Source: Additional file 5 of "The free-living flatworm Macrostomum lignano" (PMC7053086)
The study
A review that introduces Macrostomum lignano, a small, transparent marine flatworm, as a laboratory animal. Adults are 1-2 mm long and move by the coordinated beating of cilia on the epidermis. The review covers the worm's life cycle, its stem cells (neoblasts), regeneration, ageing, genome, reproduction and adhesion, and the methods available to study them.

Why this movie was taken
It illustrates the section on regeneration. It films a living M. lignano head piece after amputation of the rest of the body. The view is a single panel, pale tissue on a dark background, with no fluorescent marker described and no labels or clock in the frames seen. Small bright particles are also in view; the paper does not say what they are. The worm line, the exact level of the cut, the time since cutting, the frame interval, the playback speed and the scale are not stated, and the magnification may not be constant.

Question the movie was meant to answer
What does an amputated head look like, and what, if anything, does it do while it is being filmed?

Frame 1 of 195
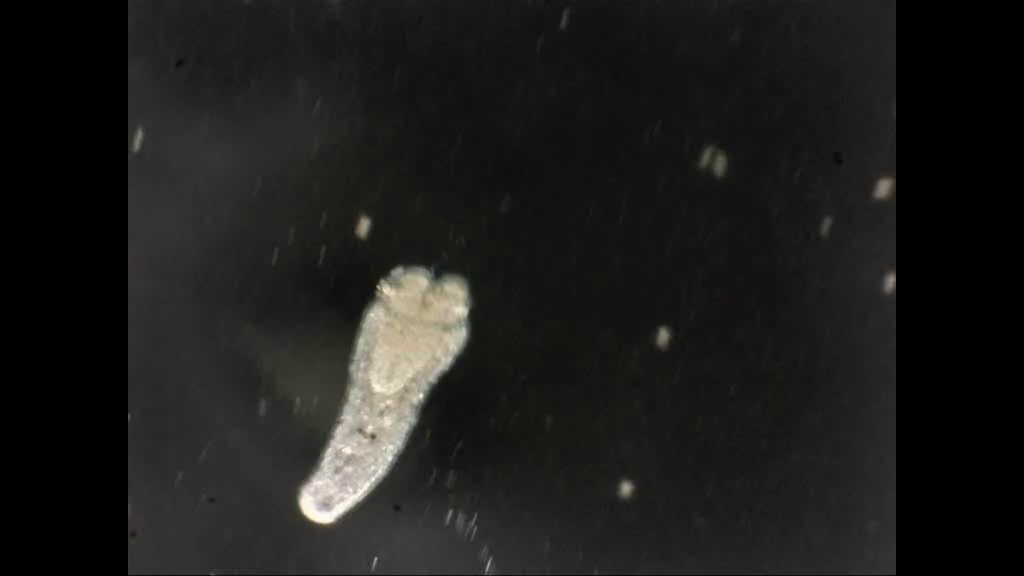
The system is a severed *Macrostomum* head, a piece that still carries much of what it needs to behave on its own. The paired dark spots are the pigmented eyes, with the brain lying close by, so the narrow rounded end is the rostrum and the broad, notched end is the cut. The denser wedge behind the eyes is probably pharynx and gut. If so, the cut was made behind at least part of the pharynx, which matters because other work shows that heads keeping brain and pharynx can rebuild the whole body from neoblasts over days to weeks. Neoblasts cannot be made out here.

Intact worms glide on beating epidermal cilia and use body-wall muscle to bend and shorten. The movie asks which of these abilities survives the loss of the trunk.

The cut end bulges in two lobes around a cleft, consistent with body-wall muscle drawing the wound margin inward while internal tissue protrudes. It looks like a fairly fresh wound with no obvious new tail, but its age is unknown. The piece is gently curved and sharp, while the surrounding particles are streaked roughly along its length. It may therefore be swimming rostrum-first with the camera following, though flowing water could look similar, and one frame cannot decide.

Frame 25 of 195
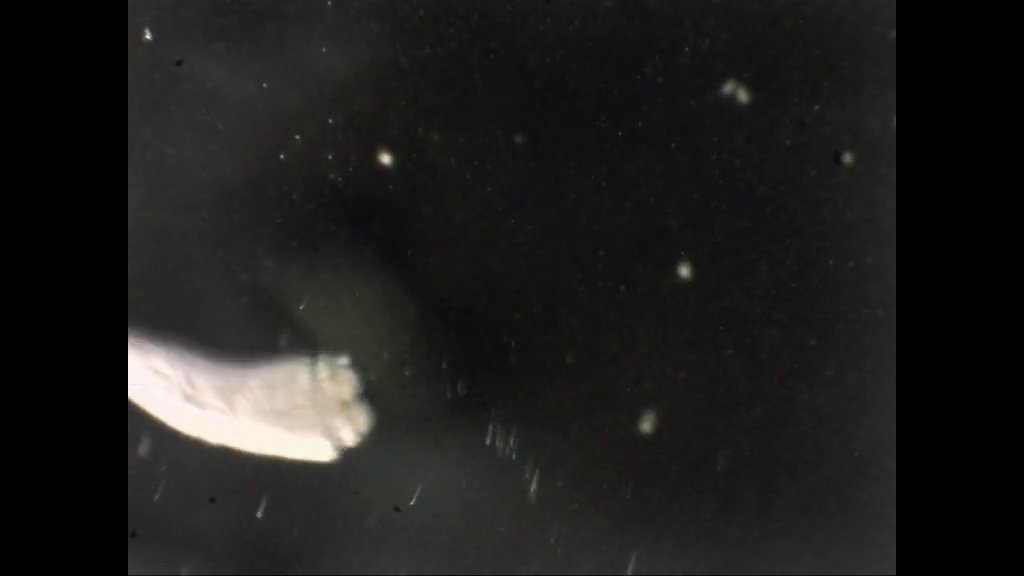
The head steers and travels on its own, so its nerve, muscle and locomotor systems still work together without the trunk. At first it advances rostrum-first while the surrounding particles slip back past it. It then stops, and the region in front of the cut shortens abruptly and bends to one side, probably through longitudinal body-wall muscle contracting more strongly on the inside of the bend. The rostrum re-extends in the new direction while the cut end stays almost in place. Circular muscle probably drives this lengthening by squeezing the body narrower.

Only then is the wounded rear drawn around, and by now the rostrum has left the field. The particles hold nearly still during the turn, which favours active movement over the flowing water considered earlier. Epidermal cilia probably provide the forward glide, though they are not resolved. The cut end remains lobed and its outline shifts as the body deforms, so this is mechanical change rather than visible regrowth.

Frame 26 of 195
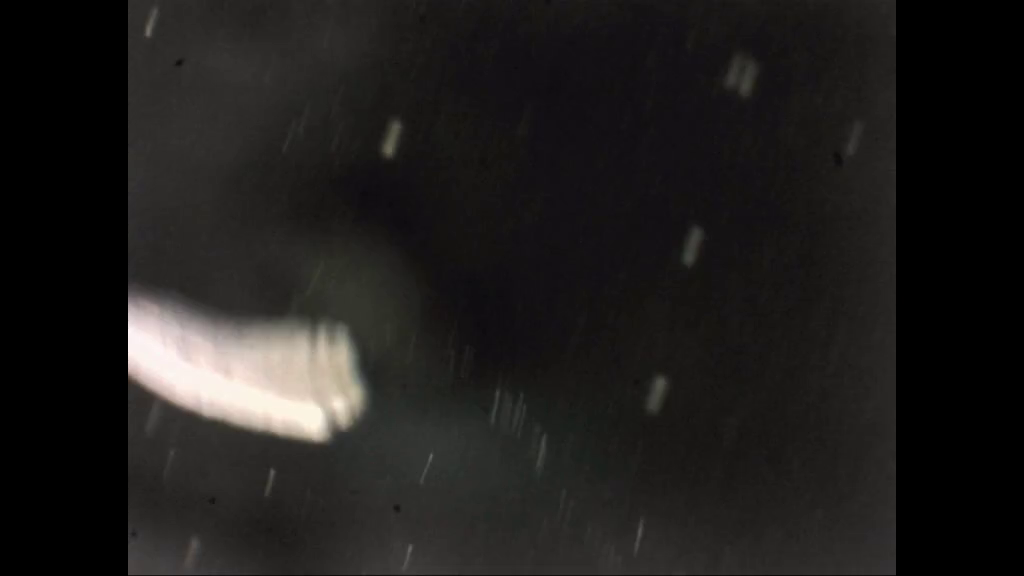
The head keeps gliding rostrum-first, and its wounded rear now follows along the body axis rather than swinging round. Most of the displacement here is not the worm's: the surrounding particles and the head shift together as the field is moved, probably by an operator following the animal. Once that shared shift is discounted, the cut end still advances slightly past the particles toward the rostrum, which remains out of view. The visible body keeps nearly the same gentle curve and width, so this small advance needs no new muscular shortening. Epidermal cilia are the likely motor, as in intact worms, with body-wall muscle holding the posture, though neither is resolved.

The wound lobes appear drawn into parallel bands; motion smear exaggerates the folds already present at the cut, so this is not closure or remodelling. The interval is also far too short to expect neoblast-driven regrowth.

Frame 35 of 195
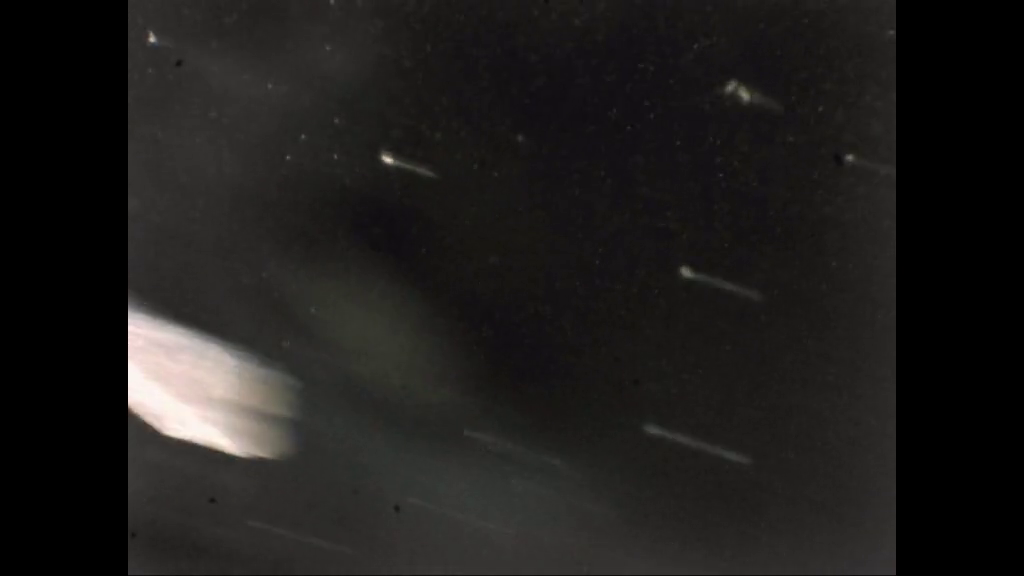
The severed head keeps cruising rostrum-first along the heading it chose, with its wounded rear following. Up to the last abrupt shift of the field, the cut end draws steadily away from nearly stationary particles. The particles stay sharp while the tissue looks streaked along its length, so at least part of that streaking is probably the worm's own motion, which strengthens the case for active gliding.

The bend left by the turn straightens out while the visible body shows no wave or obvious squeezing. That fits ciliary propulsion, with longitudinal muscle evening out its tension between the two sides, though neither is resolved.

The folds at the wound smooth into a blunt, shallowly cleft face as the rear straightens, which is soft tissue changing shape, not healing. In the current frame particles and head are swept back together, so the operator is probably recentring rather than the worm reversing.

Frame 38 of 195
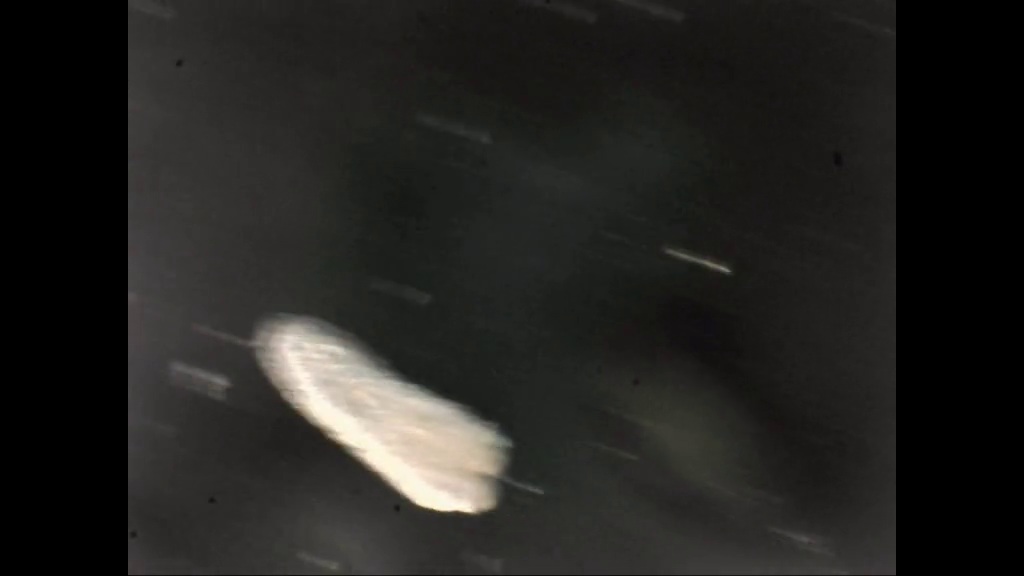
The severed head keeps gliding rostrum-first while the operator brings it back into view, so the recentring inferred earlier is confirmed. Particles and worm sweep the same way, but the head lags behind the particles, which means it is still advancing against the shift. A particle emerges from behind the cut end and the gap widens, while another meets the front of the head. Rostrum and rear advance by similar amounts.

The piece seems shorter only because the smear eases. Without clear shortening, squeezing or a travelling wave, the thrust probably comes from cilia beating along the remaining epidermis, with body-wall muscle holding the slight curve. Each ciliated cell carries its own motors, which would explain why losing the trunk does not stop locomotion.

The whole piece is visible again, with a smooth, rounded front and a still-cleft wound. The eyes are lost in the blur, and no healing can be judged.

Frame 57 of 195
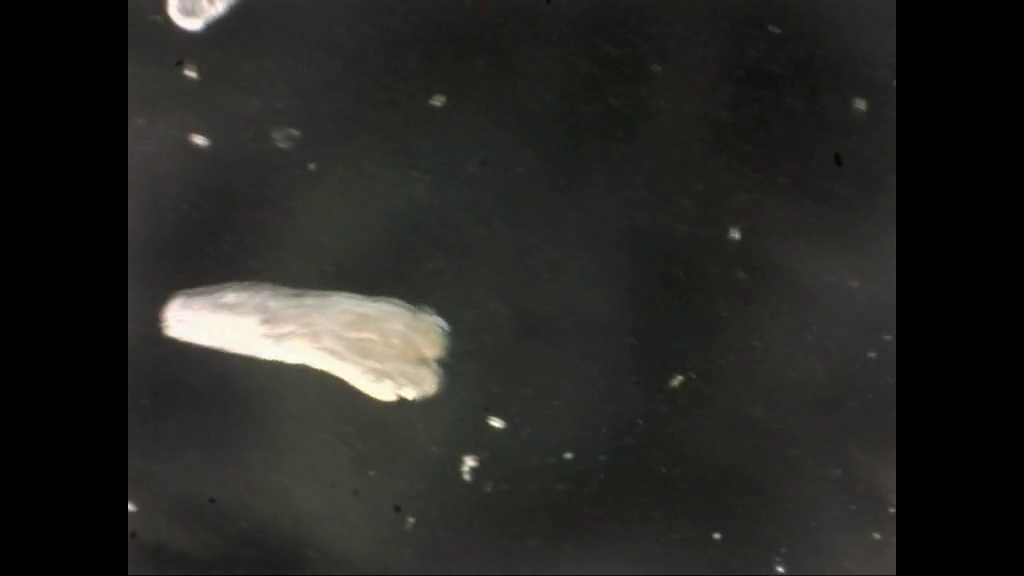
The severed head turns again, but this time it steers without stopping. It first glides with a nearly straight body past particles that slip rearward. The rostrum then swings to one side and the region behind it bows, while the wounded rear still points along the old heading. The rear comes round next and the body nearly straightens on the new course.

Longitudinal muscle probably contracts first near the front on the inside of the bend, then relaxes as the rear aligns. Forward progress stays fairly steady, and the slight thinning and lengthening are too small to account for it. That favours continuous ciliary thrust with muscle acting mainly as the rudder, unlike the earlier stop-and-shorten turn. A particle hidden along the body reappears behind the cut without obvious dragging, so the worm passes across it rather than pushing it.

The wound keeps its cleft and now shows a fine, ragged fringe at one corner, possibly loose tissue. No closure or regrowth is visible.

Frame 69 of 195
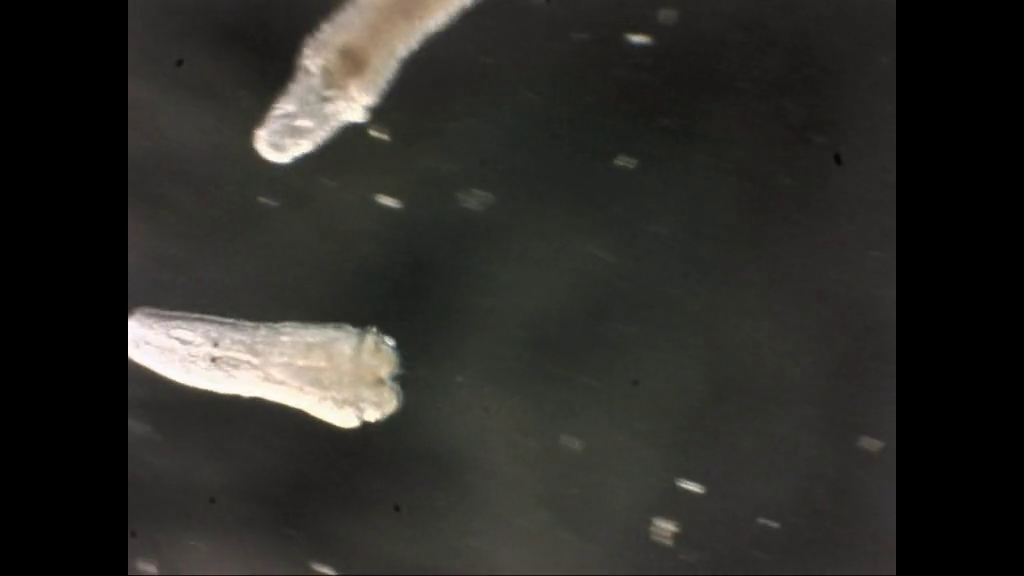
The severed head keeps cruising rostrum-first at a fairly even pace, advancing most of its own length past the particles. The paired eyes reappear across the front third of the body because the camera now matches the head's speed, which leaves the particles streaked instead. The body first straightens fully out of the turn, then its front tilts slightly the other way and leaves the field, probably a small steering correction by longitudinal muscle. No travelling wave or squeezing accompanies the advance, so ciliary thrust remains the best explanation.

A second animal moves in beside it, narrow translucent end leading, and also advances past the particles, though only about half as far. Its brownish core is probably gut, but no eyes are clear, so it could be an intact worm or another fragment. The two do not touch, and nothing shows that either responds to the other.

The corner fringe at the wound resolves into small, attached bright clumps, probably loose or protruding tissue. The cleft and folds persist without closure.

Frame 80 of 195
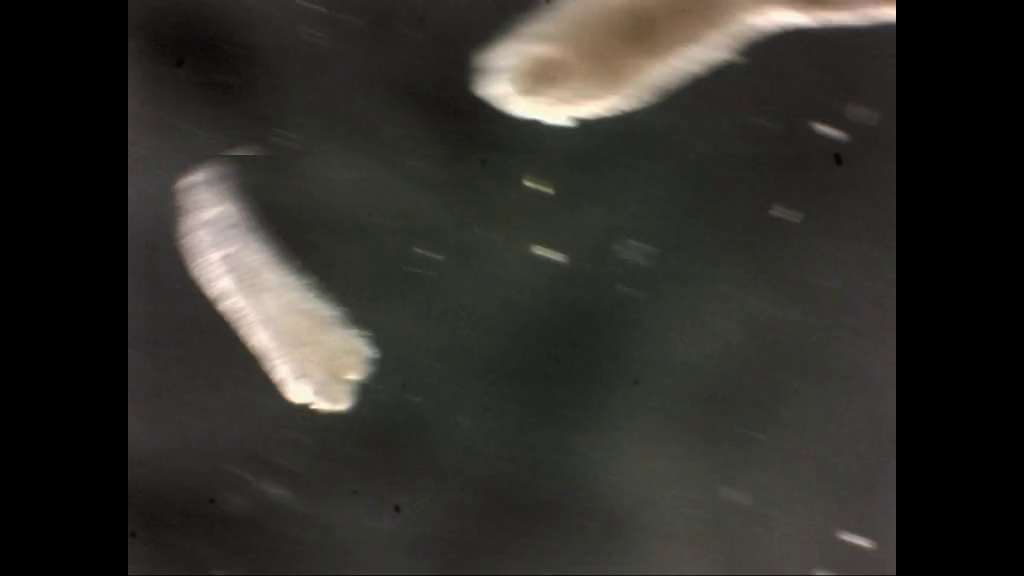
The severed head turns again without stopping. The slight tilt read earlier as a small correction grows into a turn of roughly 50 degrees. The rostrum swings first, the body bows behind it, and the rear then aligns as the bend eases. Meanwhile the cut end advances past the particles by more than two-thirds of the piece's length, at a nearly even pace throughout the turn. This repeats the sequence of the previous turn, probably with longitudinal muscle shortening the inner side while cilia keep pushing. The wound stays cleft and keeps its fringe; blur and a torn image line at the rostrum prevent a reliable length comparison.

The second animal stops advancing. Its narrow front draws back and aside, becoming blunt and broad. This fits longitudinal muscle shortening a fluid-filled or deformable body that widens in compensation, although tilting could contribute. The animals do not touch, so the retraction may be spontaneous and need not be a response to the head.

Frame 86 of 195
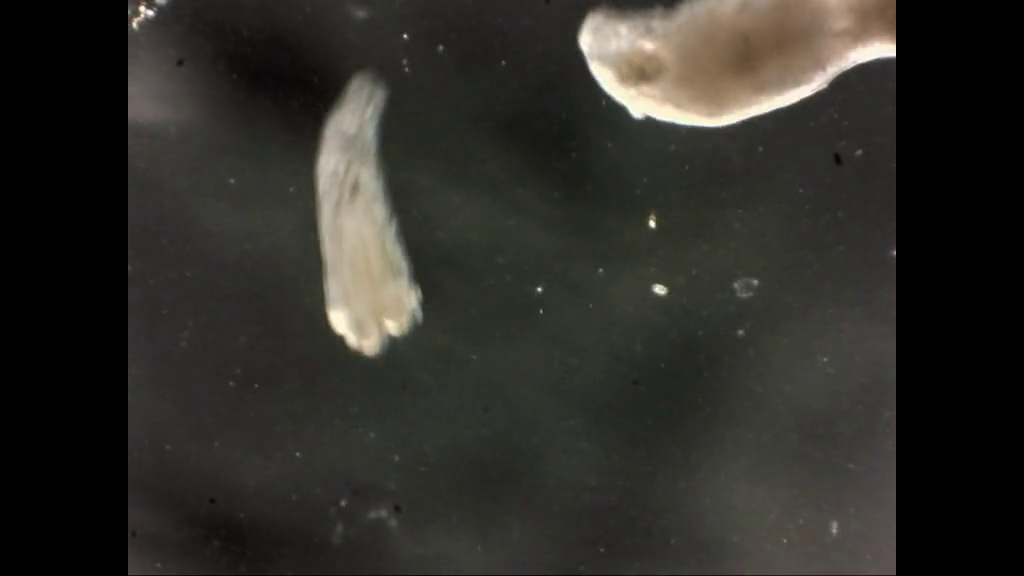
The severed head keeps turning as it glides, continuing the same turn rather than settling on its last course. The rostrum leads, the rear swings round by roughly 30 degrees, and the front is still curved inward. Longitudinal muscle on the inner side has therefore probably not relaxed fully. The cut end meanwhile advances past the particles by more than a third of the body length without an obvious pause, again favouring ciliary thrust with muscular steering.

Paired dark streaks in the front half are probably the eyes, smeared along the direction of travel. The wound now shows three bulges rather than two; the central one may be internal tissue protruding between contracted margins. They emerge as the sideways blur clears, so this is not growth.

The second animal swings its front aside and arches its body but gains no ground relative to the particles, so its halt continues and muscle rather than ciliary thrust dominates its movement for now. Its rounded internal structure lies at the front of the brown core, but cannot be identified. The animals remain apart.

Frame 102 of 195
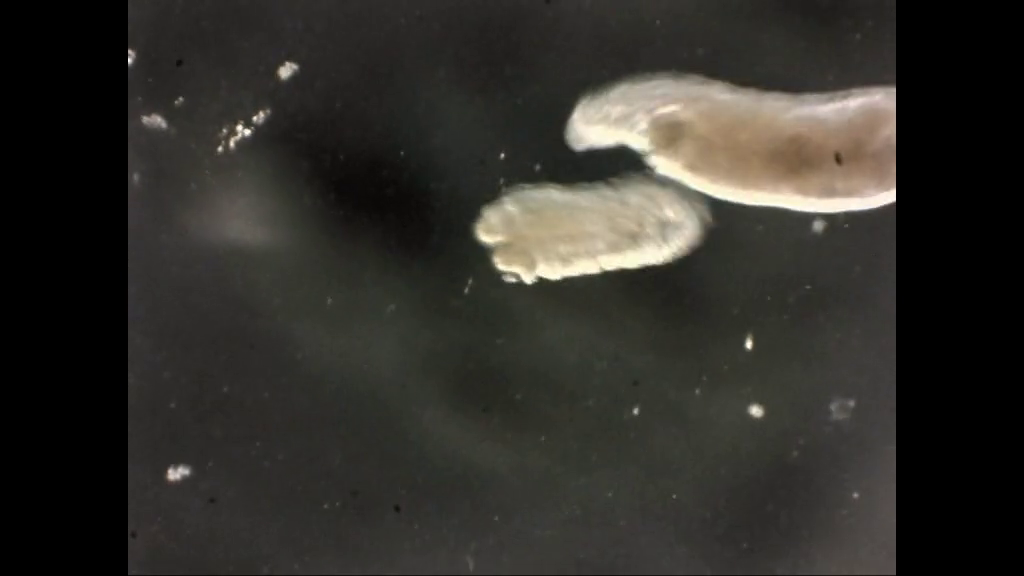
The severed head meets the second animal and changes behaviour, from gliding extended to shortening and turning aside. It first continues its turn, stretching a thin rostrum until the tip reaches the neighbour's flank. The rostrum then nearly stalls while the wounded rear keeps advancing past the particles, so the piece becomes shorter and broader, with puckers along the inside of the bend. Longitudinal muscle contraction probably causes this, although cilia pushing the rear against a stalled front could add compression.

The blunted front then swings away from the contact. Sensory cells in the rostrum may detect touch or chemical cues and recruit this muscle through the brain. However, the turn began before contact, and overlap in depth could resemble touching, so a response is plausible rather than proven.

The second animal re-extends its narrow front and hooks it toward the head's side, showing that its earlier retraction was reversible. The wound's three bulges give way to two cleft lobes as the body deforms, so they reflect soft-tissue mechanics, not healing.

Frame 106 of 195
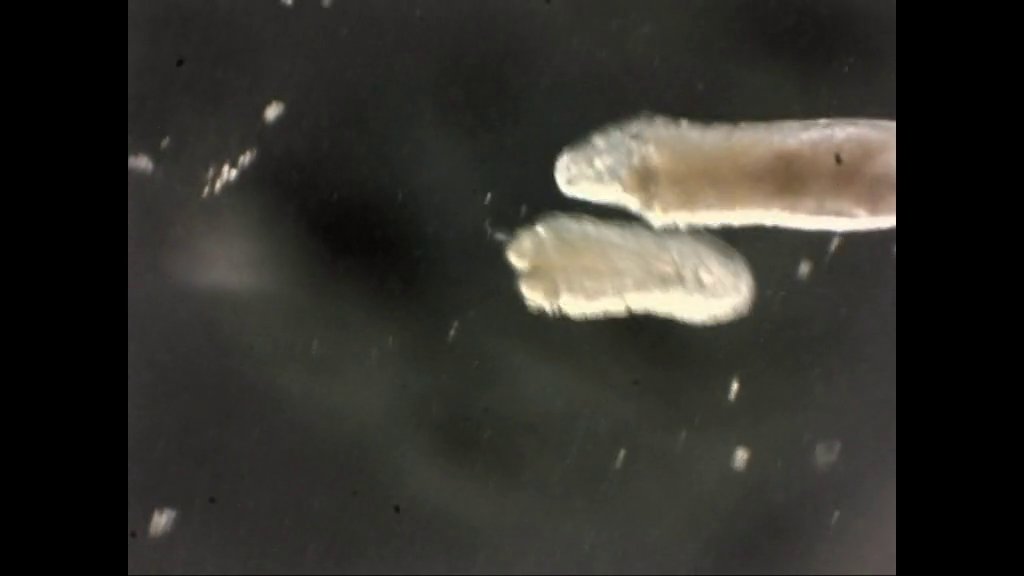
The severed head recovers from its shortened posture and glides along the neighbour's flank. Relative to the particles, which the moving field carries together, its rostrum advances by about a quarter of the body length and its rear by slightly less. The piece lengthens slightly, so the earlier stall was brief. The rostrum keeps swinging away while the wounded rear swings slightly toward the neighbour. A shallow hollow forms along the side facing away, as expected if longitudinal muscle shortens there while cilia keep pushing. The neighbour's flank could also deflect the head passively. Their margins still meet or overlap, now farther back along the head, without visibly halting it.

The second animal unhooks its front, which becomes straighter, shorter and wrinkled. Its tip hardly advances while the rounded internal structure edges forward, so longitudinal muscle is probably compressing the front. This could be withdrawal from contact or ordinary probing.

The wound remains cleft, with no visible closure.

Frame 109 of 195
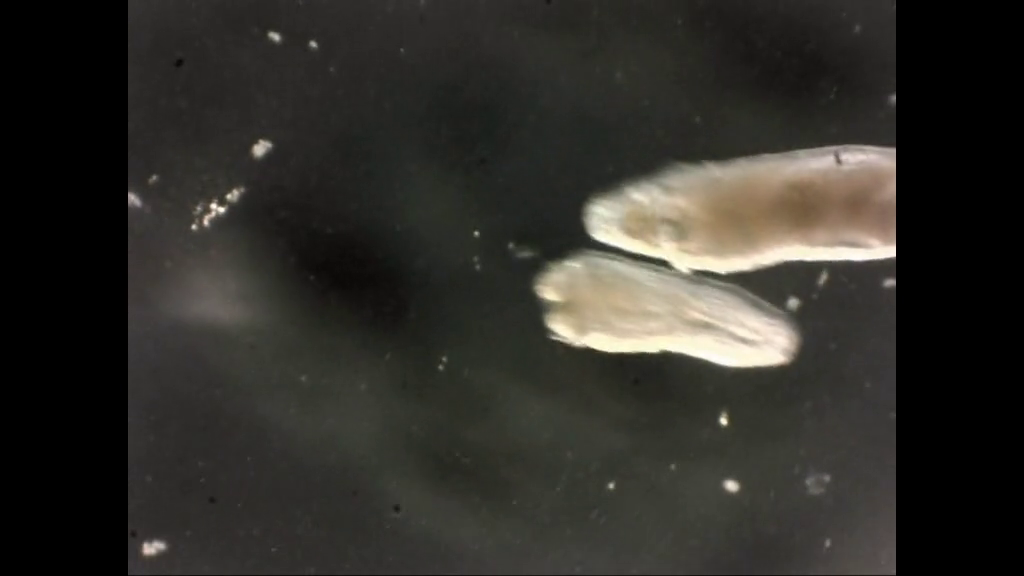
The severed head pulls out of its blunt posture and slides past the neighbour, still veering away from it. Measured against the particles, the rostrum advances by about a quarter of the body length and the cut end by less, so the piece lengthens by roughly a tenth while its front half narrows to a taper. Most of this follows a brief lag, as expected if longitudinal muscle relaxes and circular muscle squeezes the front, with cilia probably supplying the forward glide. Lengthwise lines appear in the front half; with the particles now sharp, they are probably motion streaks, folds or both.

The second animal now draws its front and the brown core behind it backward, while the rounded structure stays almost fixed relative to the surrounding particles. A paler zone therefore opens between this structure and the core. Longitudinal muscle probably drives the withdrawal, and the structure seems to be loosely held contents, or material already outside beneath the front, rather than a fixed organ. Withdrawal beside the head suits a touch response, but this animal also retracted earlier without contact.

The wound keeps its cleft lobes and corner fringe, with no closure.

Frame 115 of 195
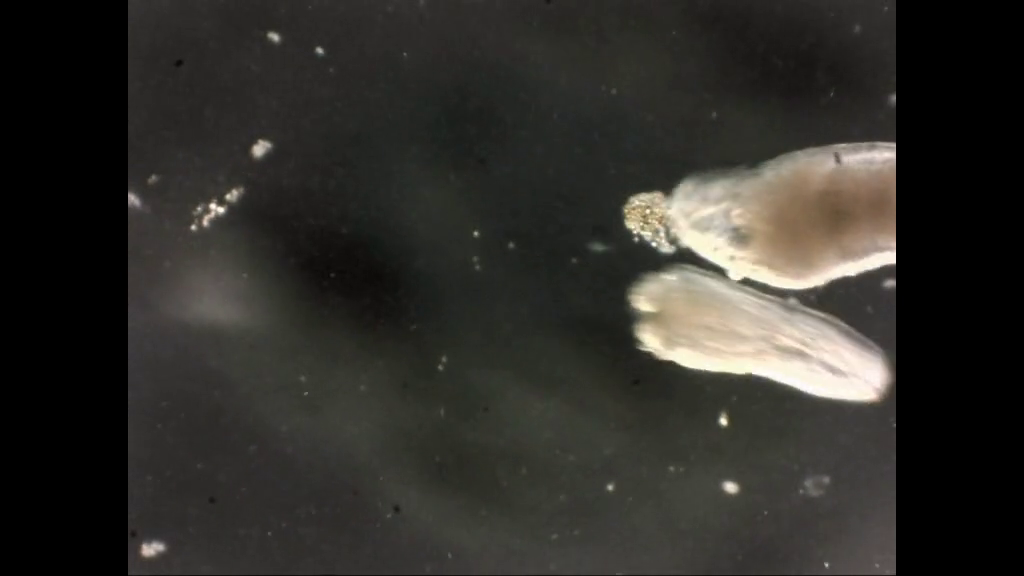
The second animal leaves behind a granular mass at its front, while the severed head glides past without stopping. The rounded structure noted earlier turns out to be this cargo. It stays almost still among the particles while the whole front, with the brown core behind it, draws back past it; it comes to lie at the tip and is then uncovered as loose bright granules. The front ends up blunt and swollen, probably because longitudinal muscle shortens it. This is probably egestion: in flatworms with a single gut opening, the mouth also expels waste [PMC12732829]. In *Macrostomum* the mouth lies on the underside behind the tip, so the mass may have been released earlier beneath the front, and only uncovered now as the animal backs away. The mouth is not resolved, however, and loss of material through a wound remains possible. The earlier withdrawal therefore looks more like part of expulsion than a touch response, though contact could have prompted it.

The head advances about a third of its length at an even pace, keeping its length and veering slightly further away. That again fits ciliary thrust with muscular steering. Its wound remains cleft.

